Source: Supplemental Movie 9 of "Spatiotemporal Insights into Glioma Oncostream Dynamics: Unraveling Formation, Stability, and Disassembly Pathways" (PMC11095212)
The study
The authors grow mouse glioma cells on laminin-coated glass-bottom dishes as a model of oncostreams (bundles of aligned, spindle-like cells found in gliomas). They film how the cells arrange and move, and test the effects of cell density, matrix, cytoskeletal drugs, calcium and neurotransmitters.

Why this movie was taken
It is the treated half of a calcium test; a separate movie shows untreated cells. The cells are GFP+ NPA glioma cells (NRAS-G12V, p53 and ATRX knock-down) from a genetically engineered mouse tumour, given 5 µM BAPTA-AM, a chelator of intracellular calcium. Green is GFP in the glioma cells; it marks the cells and does not report calcium. Single-panel confocal time-lapse, 20X, one frame every 10 min for 16 h (97 frames). The field is about 425 × 425 µm (0.415 µm per pixel). No clock, scale bar or labels are visible in the first and last frames.

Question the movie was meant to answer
Does chelating intracellular calcium affect the arrangement, shape or movement of these glioma cells over 16 h, and if so, how?

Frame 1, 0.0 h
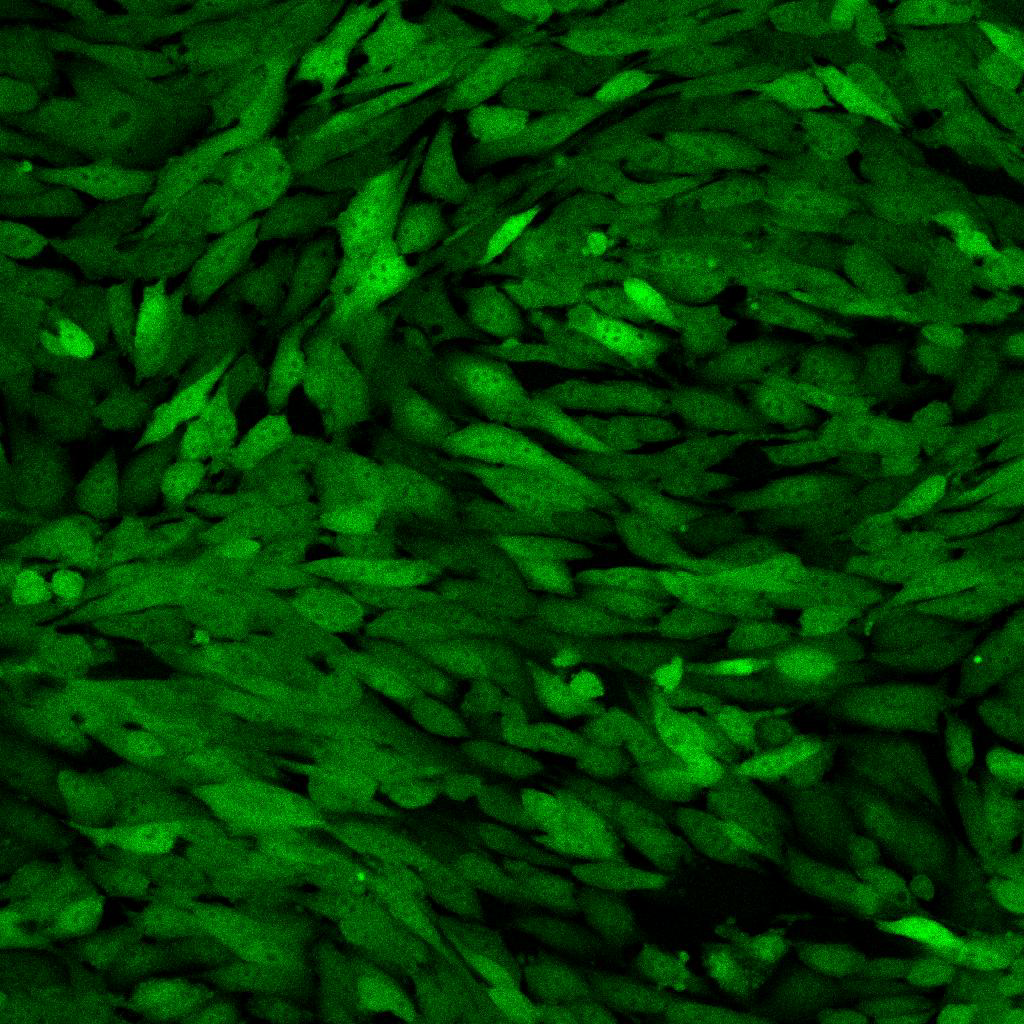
These mouse glioma cells have already packed into a nearly confluent sheet and lined up with their neighbours, the cultured counterpart of an oncostream. GFP fills cytoplasm and nucleus, leaving nucleoli as dark spots; its cell-to-cell differences probably reflect expression level, and it says nothing about calcium. Most cells are spindles lying side by side in broad streams. The streams bend and meet, and in the close-up steeply angled cells adjoin a flatter-lying group, so order is local, with no single axis for the whole sheet.

Such cells normally crawl by gripping laminin through integrins, pushing out actin at the front and contracting myosin at the rear. In crowded elongated cells, contact and steric packing favour alignment. Calcium feeds into this machinery through calmodulin and myosin light-chain kinase, calpain-driven adhesion turnover, and survival signalling. BAPTA-AM enters cells, is cleaved by esterases and buffers cytosolic calcium, so the test is whether shape, movement and alignment persist without normal calcium signals.

At the start most cells are spread and look healthy. A pair of adjoining round cells may be finishing division, while a few blebbed, fragmented cells, some beside the largest gap, look to be dying. Motion cannot be judged yet, nor can early drug effects without the untreated movie.

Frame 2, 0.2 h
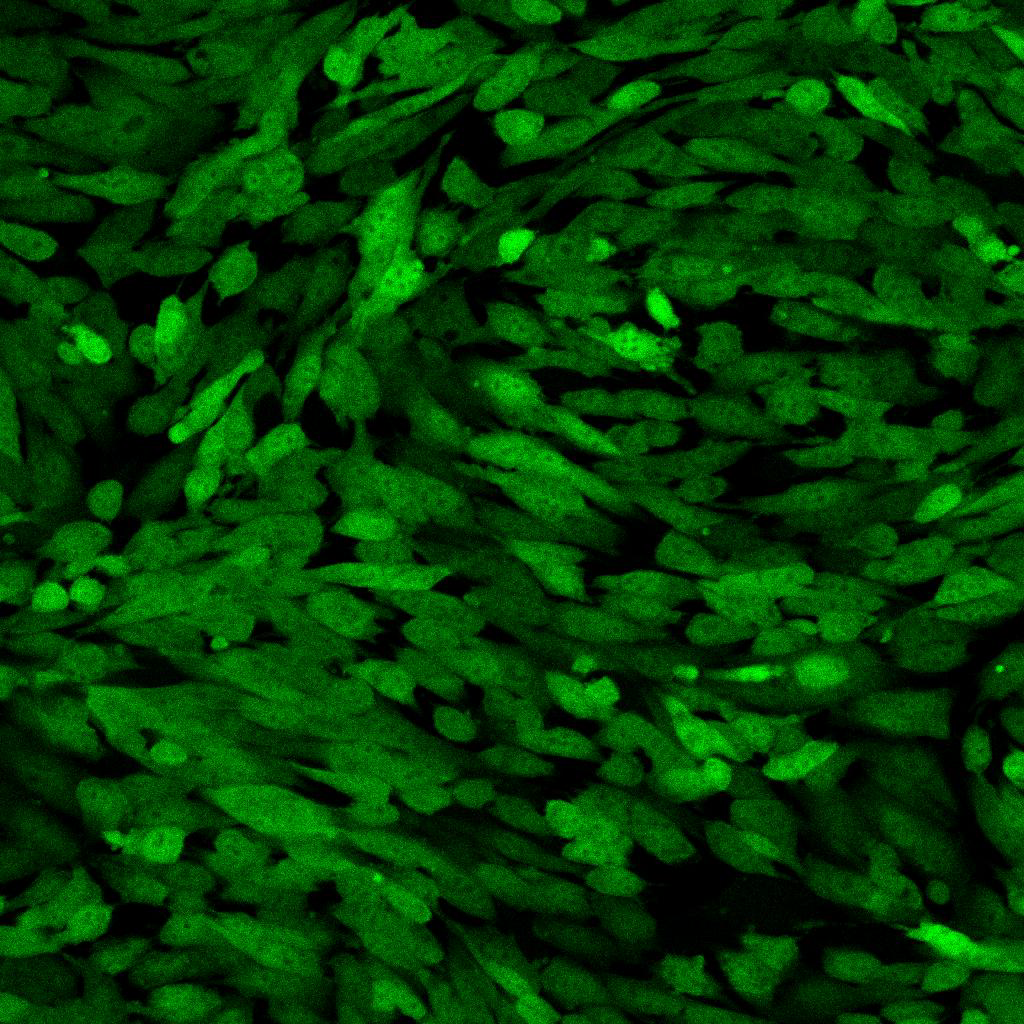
Many of the glioma cells are pulling in their ends and shortening, within 10 minutes and without losing the overall stream pattern. In the upper left stream, tapered spindles become ovals or blunt-ended rods, a slender bright cell contracts into a compact body, and one oval cell keeps thin strands like retraction fibres. Gaps open between neighbours, so cell shape is changing faster than alignment. The common displacement of nearly all cells is field drift, not collective migration.

The likely cause is a shift in the balance between adhesion and contraction, with laminin attachments releasing while cortical tension continues. BAPTA would be expected to dampen calcium-calmodulin activation of myosin, but Rho-ROCK contraction can persist; BAPTA can also disturb actin and microtubules independently of calcium. Drug addition or handling stress, or a small focus change, could contribute. Such widespread, simultaneous rounding does not suggest mitosis, and most cells remain intact, so death is not yet implied.

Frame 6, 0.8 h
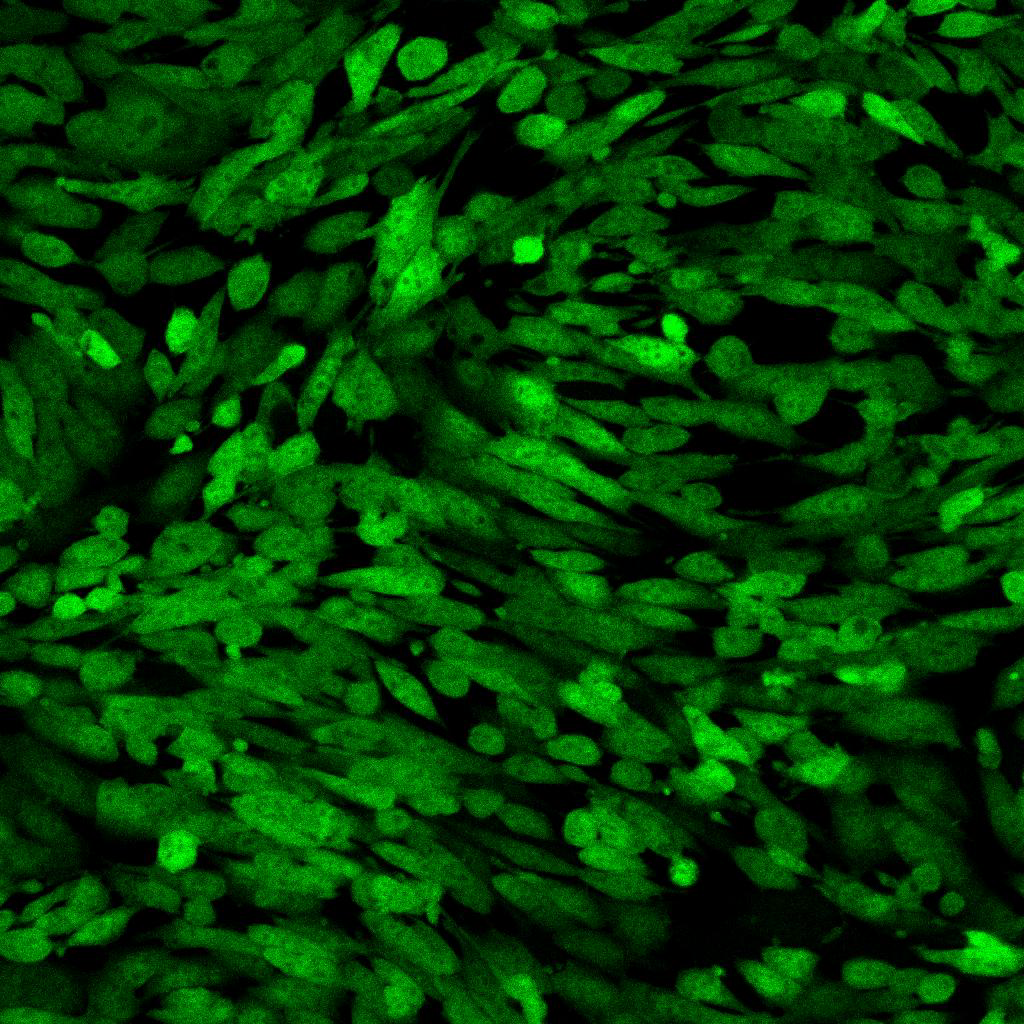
The glioma sheet keeps loosening as cells retract from one another, yet the streams hold their course. In the lower right-hand stream many spindles are now shorter ovals, and gaps between neighbours have widened. Near the bend between streams, a broad cell stays tethered to the cell below by a thin strand, which then parts as the gap opens, so retraction is outpacing attachment. Other cells, including a bright neighbouring pair with a long process, remain spread, so the response is uneven.

One slender cell does more than shorten: it pinches into three separate bodies by 0.5 h and changes little afterwards. Similar beading occurs in other cells when membrane tension overcomes a weakened actin or microtubule scaffold, which is a plausible effect of BAPTA here; apoptotic fragmentation is the alternative. A newly rounded cell by the largest gap could be dying or dividing. Most cells show little displacement beyond the shared drift, so retraction, rather than migration, probably opens these gaps.

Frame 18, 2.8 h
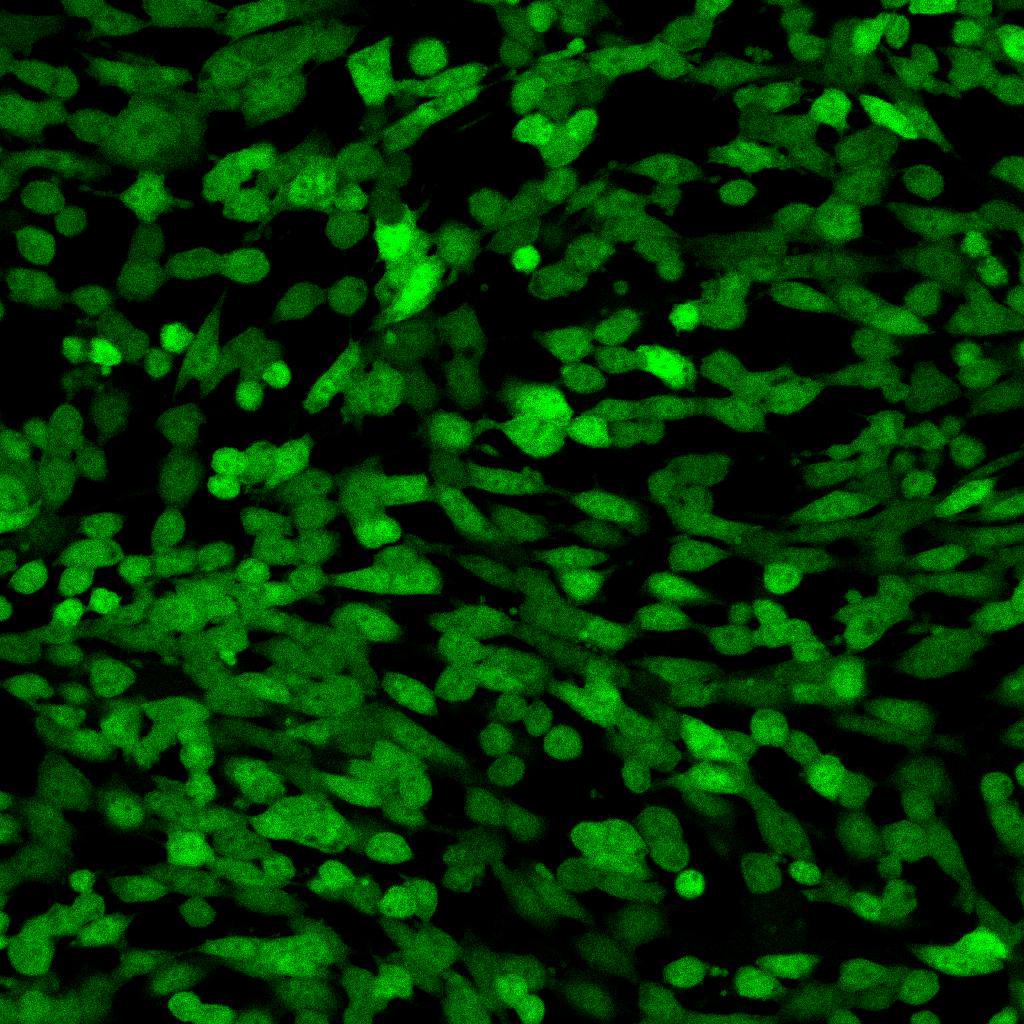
The glioma cells are now losing their spindle form across most of the sheet, and the streams are breaking into ovals, round cells and small clusters. The loss builds steadily over two hours. The bright neighbouring pair that had stayed spread draws in its ragged margins, and at the bend two bright spindles shorten late, mostly after 2.2 h, into one compact clump. Their GFP brightens as they contract, probably because the cells are thickening rather than making more GFP.

Alignment now suffers with shape. Ovals in the central and right-hand streams still point along the old axis, but upper-left cells have become too round to show one. Many cells stay near their starting places, so this looks like collapse in place rather than dispersal. Matrix grip seems to fail before cell–cell contact, since cells remain in doublets and chains; cadherins use extracellular calcium, which BAPTA-AM should largely spare. Most cells retain GFP and smooth outlines, arguing against widespread membrane rupture, though early apoptosis remains possible.

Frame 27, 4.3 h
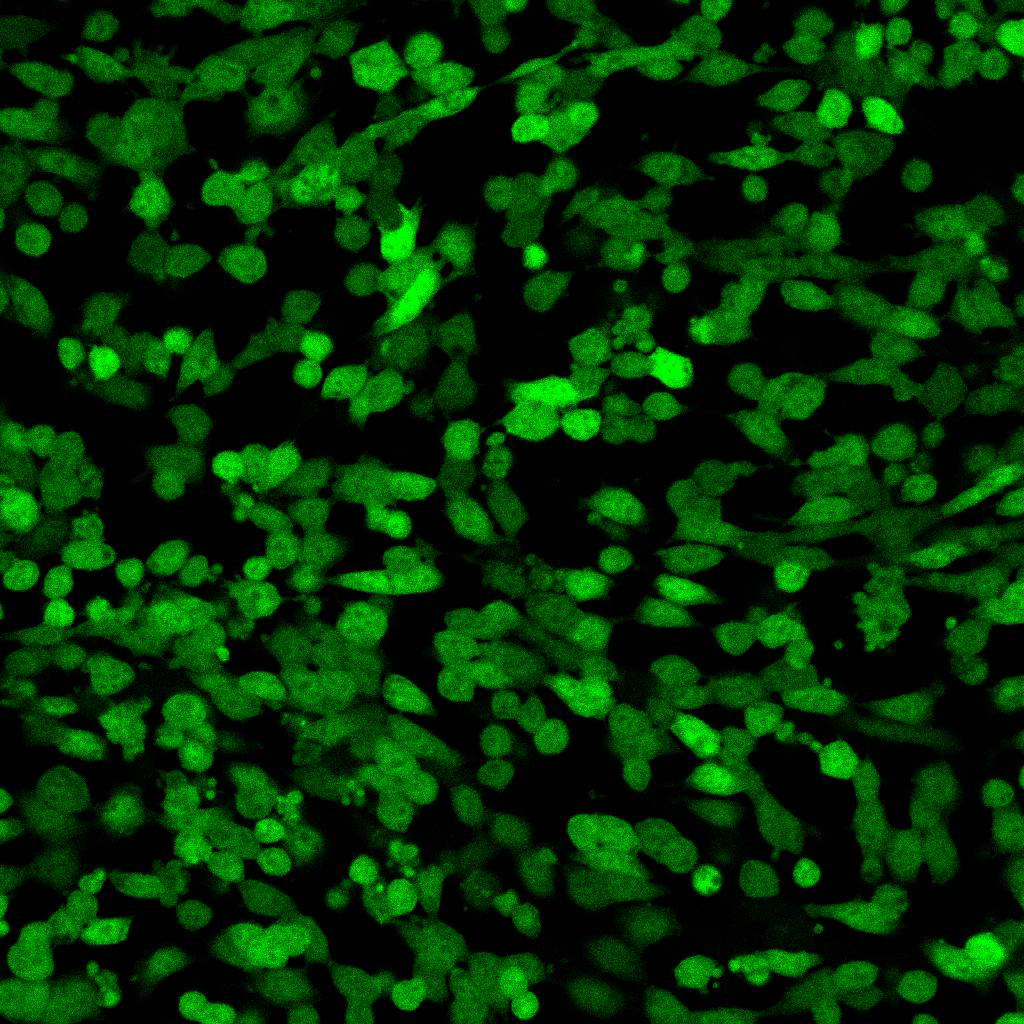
Some glioma cells are now moving from retraction to blebbing and fragmentation, but at least one of them pulls its pieces back together, so blebbing here does not yet mean death. Below the bright clump at the bend, a spindle first shortens and collapses into several small bodies at 3.7-3.8 h; most gather into one lobed body by 4.0 h and an almost smooth oval by 4.3 h, with only a bud or two left outside. A dim cell in the central stream becomes lobed from about 3.3 h, and blebbed clusters appear later above the clump, in the right-hand stream and among the lower-left cells. This staggered timing suggests that each cell crosses its own threshold.

In apoptosis, caspase-cleaved ROCK1 drives forceful contraction and blebbing (PMC8087448), but cells that lose adhesion can also bleb reversibly under ordinary Rho-ROCK tension. The kept GFP argues against burst membranes. Anoikis or BAPTA-induced stress could still kill some cells despite p53 knock-down; no caspase or dye-exclusion marker decides it.

Most cells remain whole, though retraction continues: at the upper right a bright spindle and its dim, tailed neighbour shorten together into an oval. Some right-hand spindles still preserve the old alignment.

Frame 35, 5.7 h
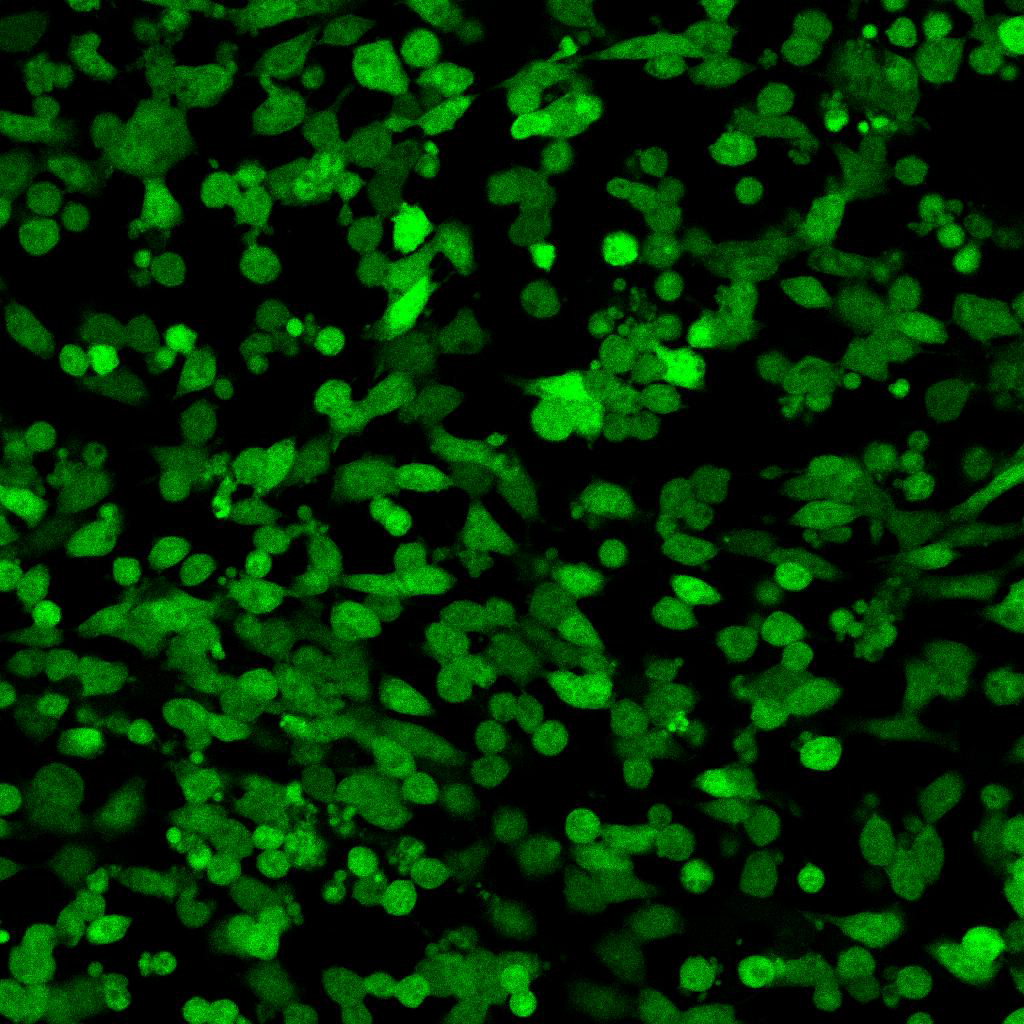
Rounding and fragmentation go on spreading cell by cell, but some glioma cells can still extend, so the collapse is neither uniform nor strictly one-way. Above the bright clump at the bend, a broad ragged sheet of cells draws in and turns lobed over about an hour, and the long bright spindle in the upper stream shortens. At the upper right, two bright ovals give way to small GFP-filled bodies, which fits continuing apoptosis.

Below the clump, in contrast, a compact cell stretches diagonally along its neighbours after about 4.8 h, and a nearby oval becomes triangular. These cells probably keep working actin protrusion and some laminin grip, perhaps because their BAPTA load or stress differs. Passive pulling by neighbours is another possibility.

One bright round cell appears suddenly at 5.7 h where only a faint blur lay before. It more likely settled into focus than divided or raised its GFP, which would fit a detached cell.

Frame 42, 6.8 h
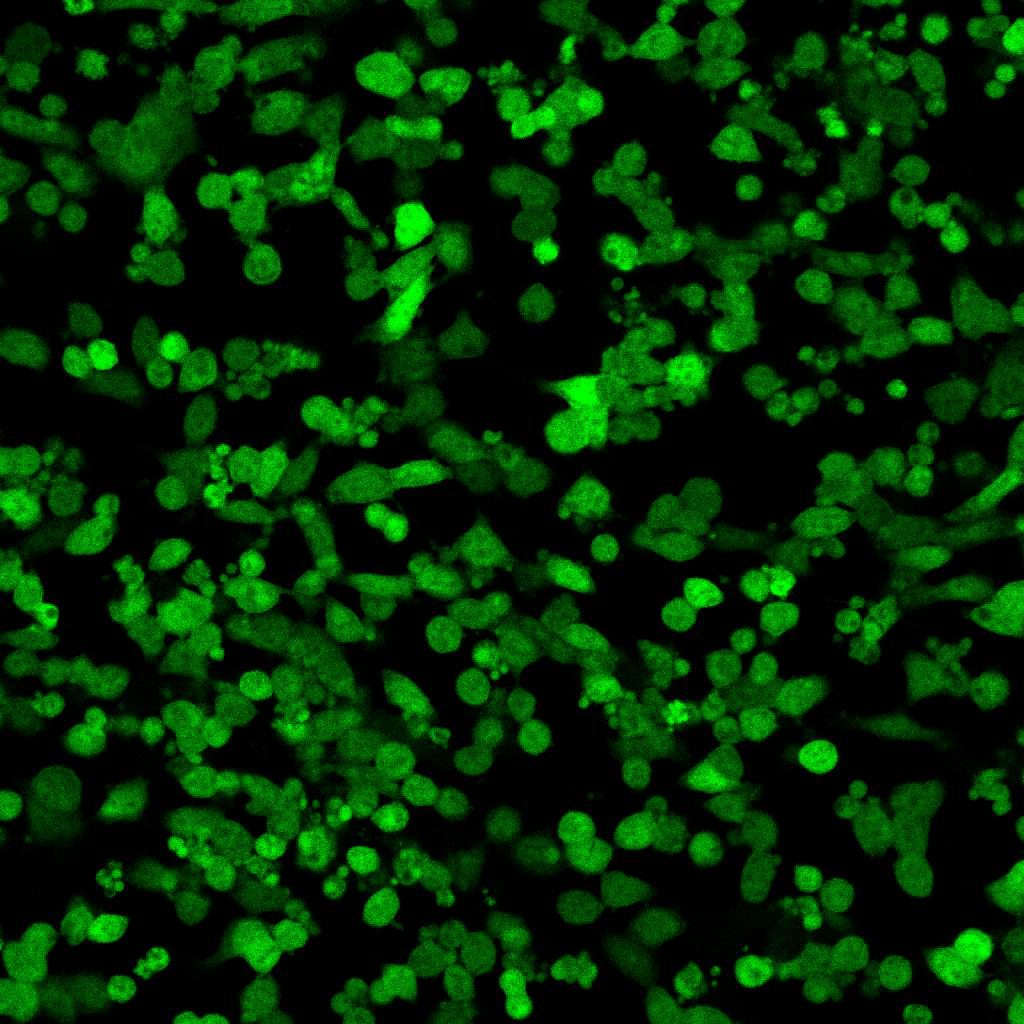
Blebbing is now spreading through the glioma sheet faster than cells recover. Below the bright clump, several rounded or compact cells become blebbed clusters within about 10-30 minutes: one in the central stream by 6.0 h, then a bright oval to its right by 6.2 h and another cell lower in the stream by 6.3 h. Retraction takes hours across the sheet, but this last step is abrupt in each cell, as expected when cortical contraction suddenly wins, either through a switch-like caspase cascade or through loss of the last anchorage. The bright oval's core is already rounding off again by 6.7-6.8 h with a few bodies still attached, so committed death is not established, although the kept GFP does fit apoptosis without early membrane rupture.

The cells that had stretched diagonally below the clump draw back, the dim one by 6.2 h and its brighter neighbour to an oval by about 6.7 h, so their extension was brief or partly passive. The long spindle in the upper stream also finishes shortening. The triangular neighbour stays spread, however, as do some right-hand spindles, so adhesion is not lost everywhere. These survivors may have less BAPTA or stronger laminin contacts. Few cells move far, and the streams survive mainly as patches.

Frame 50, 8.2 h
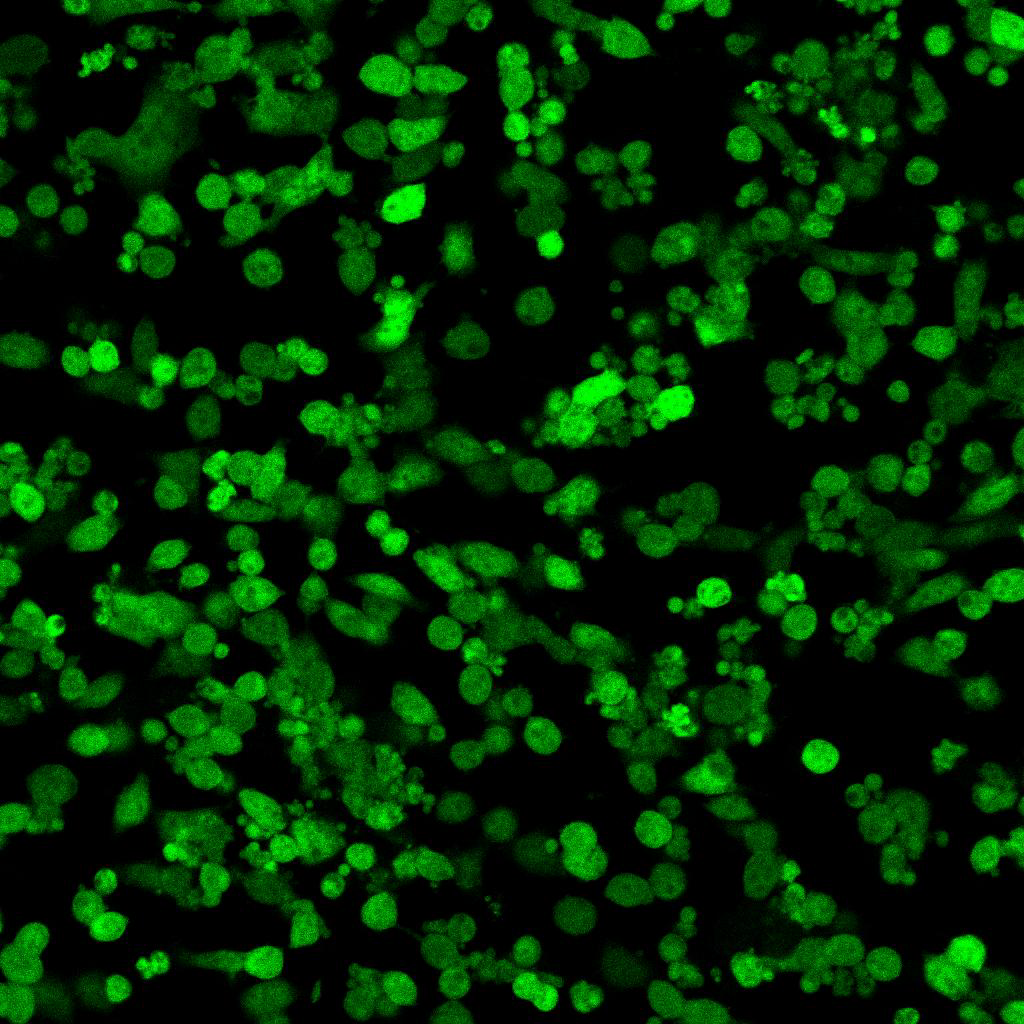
Blebbing and fragmentation continue, and cells that had held their spread shape are now failing. In the bright clump at the bend, the upper cell pulls in its pointed edge by 7.5 h. The smooth cell below it turns lobed at about 7.7 h, then blebs apart. A round cell below the clump breaks into small bodies at about 7.5 h. In a doublet to its right, one partner fragments by about 7.2 h while the other stays whole through 8.2 h, so the final trigger seems to act within each cell rather than spread by contact.

The triangular survivor below the clump rounds to an oval by about 8.0 h, so its grip was only delayed in failing. A bright upper-stream spindle, which had kept its length while its neighbours shortened, beads at one end at 8.0 h and collapses into a blebbed body by 8.2 h. This fits gradual anchorage loss followed by rapid actomyosin contraction, whether or not caspases drive it. The sheet now covers only about 44% of the field, down from about 84%, and its local alignment is the weakest so far. A few right-hand spindles and a broad upper-left cell remain spread. Local movement stays near 3 µm/h, so no directed migration appears.

